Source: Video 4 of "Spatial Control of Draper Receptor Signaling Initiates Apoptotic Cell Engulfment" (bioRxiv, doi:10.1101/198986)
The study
The authors transfect cultured Drosophila S2 cells with Draper, a fly receptor for engulfing dying cells. They replace the dying cell with beads or a flat glass-supported lipid bilayer containing phosphatidylserine (PS), a lipid exposed on dying cells, to study how Draper signalling starts.

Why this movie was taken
To follow the receptor and the actin cytoskeleton together where a cell meets the PS surface. One S2 cell carrying Draper-GFP (receptor) and Lifeact-TagBFP (F-actin reporter) settles on a 10% PS bilayer. Imaging is by TIRF, which lights only about 200 nm above the glass, so only signal at or near the contact surface is seen. Single merged panel. The caption does not give display colours; green is probably Draper-GFP and magenta probably Lifeact. One image every 55 s; the printed clock is in seconds, 110 to 1265 (about 19 min). Scale bar 5 µm.

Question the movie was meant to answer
How are Draper and F-actin distributed at the contact surface relative to each other, and does this change over time?

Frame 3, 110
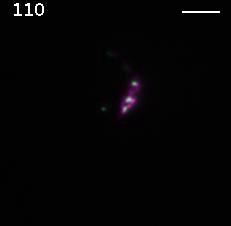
Draper is a single-pass receptor that lets fly phagocytes recognise phosphatidylserine on dying cells. In other work, ligand-bound Draper is phosphorylated on its cytoplasmic tail by the Src-family kinase Src42A and recruits the kinase Shark [PMC8092387], and this signalling is thought to lead to the actin remodelling that pushes membrane around the corpse. Here a flat, fluid PS bilayer replaces the corpse. It cannot be swallowed, so the S2 cell can only spread over it, and the evanescent field reports where Draper-GFP and Lifeact-labelled F-actin lie within about 200 nm of the glass. The experiment asks whether receptor and actin share the same zones of the contact, and whether that arrangement changes.

The cell touches down between 0 s, when nothing is in range, and 55 s, when two small patches appear with both markers, F-actin the stronger. By 110 s they have joined into a narrow strip about 5 µm long, much smaller than a spread S2 cell, so most of the cell body probably still sits above the illuminated layer. Draper is already concentrated in three puncta, which lie within a more continuous patch of F-actin, so the two overlap at this stage. A faint, separate punctum a few micrometres away, with little actin, may be another tiny touchdown, perhaps a filopodial tip. Whether PS binding built these clusters, or close membrane apposition simply brought existing receptor into view, cannot be decided yet.

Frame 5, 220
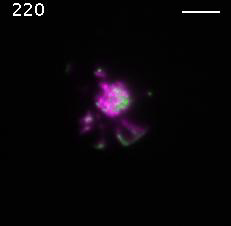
The cell is now spreading actively: its first strip of contact has grown into a compact, roughly 4 µm adhesion, and it is probing the surrounding bilayer with thin protrusions. F-actin fills most of this core, which fits local actin assembly as well as more cortex coming within evanescent range. At 165 s thin curved edges touched down beside the core. By 220 s they have given way to separate patches and a fan reaching about 4 µm out, so these outer contacts form and detach, or lift out of range, within a minute.

Receptor and actin no longer simply overlap. Draper dominates one side of the core, where actin is relatively weak, while actin dominates the other. In the fan, F-actin runs along a radial rib and Draper is more evident at the outer margin. Ligand trapping could favour Draper there, but a folded membrane edge would also look bright. Whether this sorting lasts is still open.

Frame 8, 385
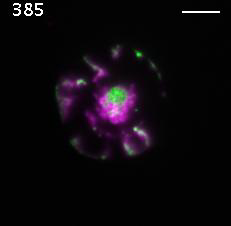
The cell has kept its receptor–actin sorting and is turning it from a side-by-side arrangement toward a concentric one. Draper consolidates into a compact patch about 2.5 µm across. It first lies at one edge of the core with F-actin mostly opposite; by 385 s actin flanks it on both sides as well, but the outer side carries only faint signal, so the enclosure is still open. Draper's brightness shows that membrane is close to the bilayer here, so the weak Lifeact signal suggests real actin depletion rather than lift-off. PS-bound receptors may be clustering while actin disassembles beneath them and assembles around them; inward actin flow could also gather receptor. The movie cannot yet separate these.

Meanwhile the cell reaches outward: short-lived contacts become arcs tracing an interrupted rim about 14–15 µm across, where Draper and actin often still overlap. The dark gap between rim and core is probably membrane arched beyond evanescent range, so the cell touches down at its margin before sealing the space between.

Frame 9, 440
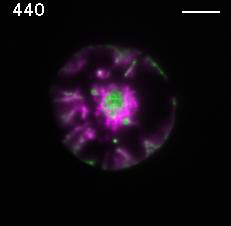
The cell has now organised its contact around one centre: F-actin closes into a full collar around the Draper patch, including the outer side that was thin at 385 s, though it is still thinnest there. The patch stays about 2.5 µm wide but now sits nearer the middle of the actin. This could come from actin assembling on the open side, the receptor cluster being carried inward, or both. Receptor and actin still mix along one flank of the patch, so the sorting is incomplete.

Small Draper puncta appear at the collar's outer edge and in the gap beyond. They may be new receptor clusters on their way to the centre, but one frame shows no direction, and vesicles or membrane folds remain possible.

At the margin, the separate arcs have become a nearly continuous, round rim about 16 µm across, as expected if a lamella is spreading in most directions. Actin-rich ribs, several of them radial, with some Draper, bridge part of the gap, which stays mostly dark on one side.

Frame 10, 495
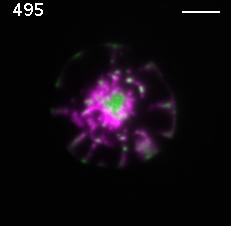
The cell is now filling in its contact from the core outward rather than extending its margin. F-actin expands the core by about 3 µm toward the side where actin-rich ribs lay at 440 s, probably as the ribs and arched membrane join it. The rim stays about 16 µm across but breaks up, and mostly radial spokes span the gap, so the marginal contacts remain unstable.

The Draper patch barely moves and stays about 2.5 µm wide, so it now sits off-centre. For this interval, that favours actin remodelling around a stable receptor cluster over transport of the whole cluster. Actin remains weak beneath it, though receptor and actin still mix along its flanks.

More puncta containing both Draper and F-actin now surround the collar. One earlier punctum at its edge is gone, and mixed signal appears nearer the patch, as if it had moved inward and merged. At 55 s per frame, however, its identity is uncertain; disassembly and new touchdowns remain possible.

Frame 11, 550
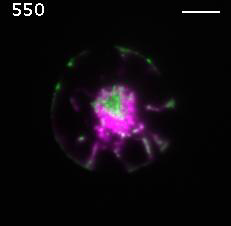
The cell has not kept the added core contact. The actin-rich extension seen at 495 s is gone, so the filling-in I described was temporary, and the core is again compact, about 6 by 7 µm. Actin may have disassembled there, been drawn inward, or risen out of evanescent range with the membrane. Most puncta around the collar on that side and beyond the patch have also vanished; they may have joined the core, but the 55 s gap hides their route.

The Draper patch stays in place while actin reorganises around it, again favouring a stable receptor zone over transport of the whole cluster. Dense F-actin now lies mainly on one side and flank. Opposite, the collar is thin and mixed, and Draper extends ragged arms to the core's edge. The ring is therefore not a fixed structure.

The margin still spans about 16 µm, with contacts lost on one side and rejoined into a long arc on another, consistent with repeated touchdown and release without net spreading.

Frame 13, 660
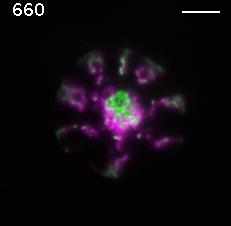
The cell is enlarging its receptor-dominated zone and replacing thin margin contacts with broader adhesions. The Draper patch reaches roughly 3.5 µm across by 605 s, where it meets the core's edge on one side and the actin collar has almost gone. Draper in the core rises only modestly over that step while core F-actin falls by about a quarter, so loss of actin around the patch probably accounts for much of the change, with receptor recruitment or merging of clusters contributing. By 660 s the zone keeps its area but lengthens to about 4.5 µm: thin actin flanks it again, while Draper extends into the formerly actin-dense side, where the two now mix, and central Draper is still rising. The patch shifts nearly 1 µm, but core and rim shift similarly, so it still looks stable within the cell.

At the margin, thin arcs give way within 55 s to separate radial wedges and spokes, probably where lamella folds settle onto the bilayer while the clefts between stay arched. Several wedges carry Draper outward and F-actin inward, so partial sorting also occurs outside the core. The contact spans about 17 µm, little more than before.

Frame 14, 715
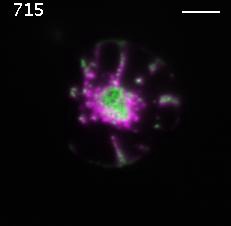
The cell is adding receptor to an elongated Draper zone and surrounding it with actin again. The Draper-dominated domain was already about 4.5 µm long at 660 s and hardly changes in area, but its outline smooths and central Draper rises by more than a tenth. F-actin lies around nearly all of it, though the collar is still thinnest at one end. The original lobe has the least actin, while the newer extension keeps some, as expected if receptor accumulates first and actin clears later. Receptor merging or redistribution within the patch is also possible.

F-actin widens the core from about 6 to 8 µm, mostly toward a side where a broad wedge stood at 660 s. That wedge has gone, leaving scattered puncta with both markers, and the margin there is closer in. The lamella probably partly withdrew and its actin joined the core, as peripheral F-actin falls while core F-actin rises, but the similar extension at 495 s did not last. Elsewhere most wedges have collapsed to thin spokes, puncta and faint rim arcs, so the broader adhesions of 660 s were transient.

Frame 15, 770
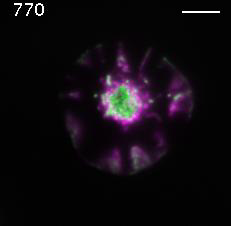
The cell is consolidating its receptor zone: the elongated Draper domain rounds out to about 4 µm across, and F-actin tightens around it. The newer lobe, which still held some actin at 715 s, is now more clearly Draper-dominated. Central Draper rises only slightly while core F-actin falls by about a sixth, which supports receptor accumulating first and actin clearing later, though receptor redistribution could contribute. Sorting is still incomplete, with the markers mixed along both flanks and Draper-rich arms reaching the core's edge.

The core shrinks from about 8 to 6.5 µm because the broad actin region on one side, with most of its puncta, is gone. As at 550 s, added core contact did not last; its actin may have been drawn inward, disassembled or lifted out of range. The patch shifts about 0.8 µm away from that side, and the margin ahead of it advances further still, so the whole contact appears to move, or the stage does, and the shift is not evidence of receptor transport within the cell.

The margin has recovered to about 17 µm, and broad wedges touch down again where thin spokes or gaps lay, so the lamella keeps cycling through short-lived contacts.

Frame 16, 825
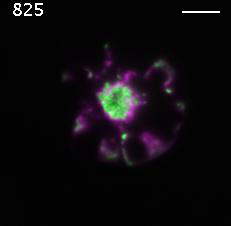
The cell is clearing actin from the mixed border of its receptor zone rather than adding receptor. The area where Draper outweighs F-actin grows by about a quarter, from 4 to roughly 4.4 µm across, by filling in the ragged border between its arms, mainly on a flank where receptor and actin were mixed. Yet central Draper and the extent of bright Draper do not increase, while core F-actin falls by about a fifth and the core draws in slightly toward 6 µm. Draper now reaches the core's edge on that flank and the collar there is thin, leaving a thicker actin crescent opposite. Disassembly of actin among receptors already in place fits this; actin moving aside is also possible. The patch's centre shifts about 0.8 µm, but both its edges and the margin shift the same way, so the contact, or the stage, has moved.

Several puncta near the collar are gone. One elongated cluster appears replaced by a Draper arm joined to the core, as if it had merged. A new Draper-rich punctum lies on a thin strand linking margin and core, a plausible delivery route, though its direction is unknown.

The margin draws in by about 1 µm overall and its wedges rearrange again, so the receptor zone sharpens without net spreading. Draper is dimmer at the patch's centre, from less receptor or slightly raised membrane.

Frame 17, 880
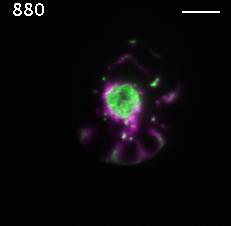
The cell is rounding off its receptor zone while the actin collar thickens on a different side. Draper's ragged arms are gone, leaving a smooth disc about 4.4 µm across with less mixing at its edge, so the sorting is sharper; its area and total Draper are unchanged. F-actin now thickens on the flank where the collar had nearly vanished at 825 s and thins on the side of the former crescent, so the collar turns over within a minute while the disc persists. The disc shifts about 1 µm toward the thinned side, but features across the margin shift by a similar amount, so the whole contact or the stage has moved and actin need not be pushing the receptor. The dimmer centre also remains, low in both markers, so slightly raised membrane is plausible.

F-actin also extends about 2 µm from the disc toward the punctum on the strand, but a punctum still lies at the same distance from the disc and now contains more actin, which weakens the idea of delivery along that route. Another bright Draper cluster lies about 2 µm from the disc's edge, nearly 3 µm inward of one at the margin at 825 s; it may be the same one carried in, though that would be a fast trip for one interval. The margin withdraws mostly on one side, so contact narrows without shrinking the receptor zone.

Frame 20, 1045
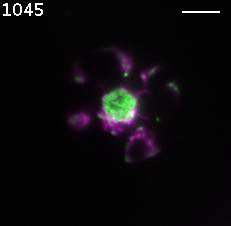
The cell keeps a stable receptor disc while its actin collar is rebuilt from one side to another. The Draper disc stays about 4.4 µm wide with its dim centre and a constant amount of Draper; its net drift over 165 s is under 1 µm and is mostly shared with the margin. Over the same time, the thickest F-actin moves from beside and below the disc to the opposite flank, then clockwise around the edge to where it lies at 1045, always leaving part of the edge nearly bare. Local assembly and disassembly, perhaps as a travelling wave, would explain this better than a fixed actin ring. Draper and actin still overlap brightly on one flank, so sorting is incomplete.

The Draper cluster that lay about 2 µm from the disc at 880 is a little under 1 µm closer at 935, against the collar, and is no longer separate by 990, when the disc bulges there. Such a merger suits inward flow of receptor clusters with actin, though identity is inferred across 55 s gaps. The disc has not grown, so any such delivery is small or balanced by loss.

The margin regains about 16 µm, then draws in slightly as wedges and loops form and vanish, so the cell keeps probing without net spreading.

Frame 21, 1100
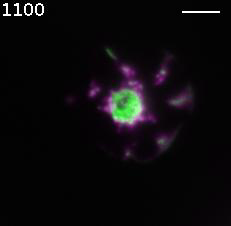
The cell dismantles the thick actin crescent on one side of the receptor disc and redistributes F-actin as short, uneven projections around most of its edge. This supports rapid collar turnover, but less clearly a travelling wave, because actin appears in several places at once. The Draper disc persists, about 4.4 µm across, and shifts nearly 0.8 µm. On the side it moves away from, actin gained on one part of the edge is offset by loss of the crescent beside it, so there is no net filling behind the disc. The margin advances by nearly 2 µm on the side the disc moves toward and loses its large adhesion opposite, so the whole contact, or the stage, has probably moved rather than the receptor alone.

Above the disc, an actin wedge sits slightly further inward and its Draper punctum is gone; a mixed cluster about 1 µm nearer the disc now touches the collar. Inward flow of receptor with actin at about 1 µm per minute is plausible, but a new touchdown could look the same.

The disc keeps an off-centre pocket, low in both markers, close to where its interior was dim before. That favours locally raised membrane over actin displacing receptor.

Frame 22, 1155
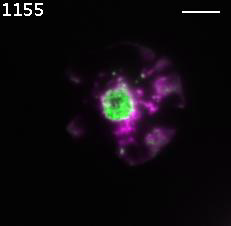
The cell builds F-actin across its contact in a burst: near-surface actin rises by more than 40% in 55 s, both beside the disc and at the margin, while Draper hardly changes. Assembly therefore outpaces any change in how much receptor-bearing membrane is in range. Beside the disc the new actin lies mainly on one flank and below, as a dense extension reaching 2–3 µm out, almost to a punctum at the margin; the opposite flank stays thin. Separate actin clusters bridge much of the gap to a broadened wedge on the actin-rich side.

The disc shifts about 1 µm away from that flank, but margin features shift similarly, so the contact or the stage has moved. More actin does lie on the trailing side this time, but since the last step showed no net gain there, assembly need not follow or push the receptor zone.

The disc stays about 4.3 µm wide and keeps its dim pocket, which fits membrane raised within the receptor zone, although receptor exclusion is possible. The actin wedge and mixed cluster above the disc are gone, replaced by a bulge carrying Draper and actin, as expected if they merged, though disassembly is possible. A Draper punctum now sits inward of a marginal strand, but its origin is unclear.

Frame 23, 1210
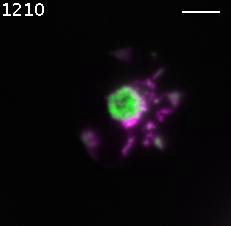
The cell loses most of the actin burst it had just made while the receptor disc stays intact. Near-surface F-actin falls by more than a quarter, and what remains beside the disc, still about 4.4 µm wide, is concentrated on one flank and below; the other half of its edge is nearly bare. A band of mixed Draper and actin lines the actin-rich flank, so sorting there is incomplete.

The disc moves about 0.9 µm toward the actin-rich flank, reversing its last step, and the strip it leaves stays dark. Actin therefore cannot be pushing it from behind this time. The margin behind draws in by nearly 2 µm, narrowing the contact to about 13–14 µm, so withdrawal or displacement of the whole contact remains plausible, and the movie cannot isolate movement of receptor alone.

The actin extension below shrinks to a dense block against the disc, leaving a separate strand, while broad adhesions break into puncta. This fits disassembly, inward collapse or lift-off. One remnant keeps Draper outside and actin inside. The Draper bulge above is gone. The dim pocket persists but is shallower, and here it is no longer clearly low in actin.

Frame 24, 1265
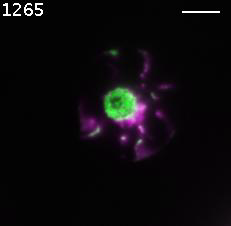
The cell ends the movie with its receptor zone sharply sorted from actin, but it still has no closed actin ring. The Draper disc stays near 4.4 µm wide and shifts back about 0.5 µm, along with the margin. F-actin condenses into a dense fan on the flank that already held most of it, while the rest of the edge is almost bare. The amount of actin on that side is about the same as before, so this is redistribution rather than new filling behind a moving disc. Many scattered clusters on that side are gone, so some of their actin may have collapsed inward.

Two new marginal wedges carry Draper at the inner tip and F-actin outside, so the Draper-outside order of earlier wedges is not a rule. Receptor gathering ahead of inward delivery is possible, as is a folded edge. The dim pocket is distinct again, low in both markers and off-centre.

Overall, early overlap gave way to a persistent, actin-poor receptor domain beside rapidly remodelled actin.

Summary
An S2 cell meeting PS on a flat bilayer cannot engulf it, so it spreads and reorganises its contact. Contact starts by 55 s, and at 110 s Draper puncta lie within a small F-actin patch. By 385 s Draper has consolidated into a compact, actin-poor patch about 2.5 µm wide, which actin closes around at 440 s, when near-surface actin peaks. A thin lamella touches down at a rim 14–17 µm across and repeatedly makes and loses contacts. The Draper-dominated zone widens from about 2.8 to 4.4 µm between 550 and 825 s. Central Draper rises until about 770 s; the last widening is mostly actin clearing from a mixed border, with no added receptor. Thereafter the disc is stable, while actin around it is rebuilt within a minute, including a brief contact-wide burst at 1155 s, ending as a one-sided fan at 1265 s. The disc's back-and-forth shifts are largely shared with the margin, so they are whole-contact or stage movement. PS binding probably retains and clusters receptor while actin is cleared beneath and assembles beside it. Inward flow may deliver more Draper; 55 s sampling cannot prove that here, but in the study's receptor-only movie, at 15 s intervals, clusters travel inward to the central zone at roughly 1.6 µm/min.

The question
The movie answers this clearly for this one cell: receptor and F-actin overlap at first, then segregate. The marker assignment is supported by the receptor-only movie, where Draper forms the same kind of compact central zone. Overlap is clearest at 110 s. At 495 s Draper forms a small patch inside broad actin; at 770 s a larger domain has a mixed border and an actin collar; at 1045 and 1265 s a Draper disc contains little actin, with dense actin mainly on one side. The final arrangement is therefore not a closed ring, and some edge overlap persists. Marginal contacts remain mixed or variably sorted. This movie does not show what causes the sorting. In a companion movie, a chimeric receptor with Draper's intracellular part on a bilayer carrying a protein ligand (FKBP) also goes from overlap to segregation, so PS itself is probably not required. A signalling-dead comparison is missing. T cell synapses likewise have a central zone where actin is sparse, and centripetal actin flow carries receptor clusters toward the centre [PMC4956410].

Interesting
1. The Draper disc stops growing at about 4.4 µm after 825 s, and its Draper content then stays level within about 5%, although actin keeps remodelling. Receptor supply may be exhausted, or delivery balanced by loss. In the receptor-only movie the central zone also stays near 2.4 µm for 25 min while clusters keep arriving, which favours balance or compaction. The plateau is well supported, its cause is not. Varying Draper expression and PS density, with photobleaching of the disc, would test this.

2. A pocket low in Draper lies just off the disc's centre from about 825 s to the end, usually low in actin too. Membrane may be raised there, perhaps by an attempted uptake or trapped material, or receptor may be excluded or internalised. I am confident of the pocket, unsure of its nature. A membrane dye with interference or multi-angle TIRF imaging would distinguish these.

3. Marginal wedges at 1265 s carry Draper at the inner tip and actin outside, whereas across most earlier frames peripheral Draper lies slightly outside actin. Actin flow could be sweeping receptor inward, though folds could mimic this; confidence is low. Two-marker tracking of Draper clusters and actin at one-second intervals, with Arp2/3 or myosin inhibition, would test it.

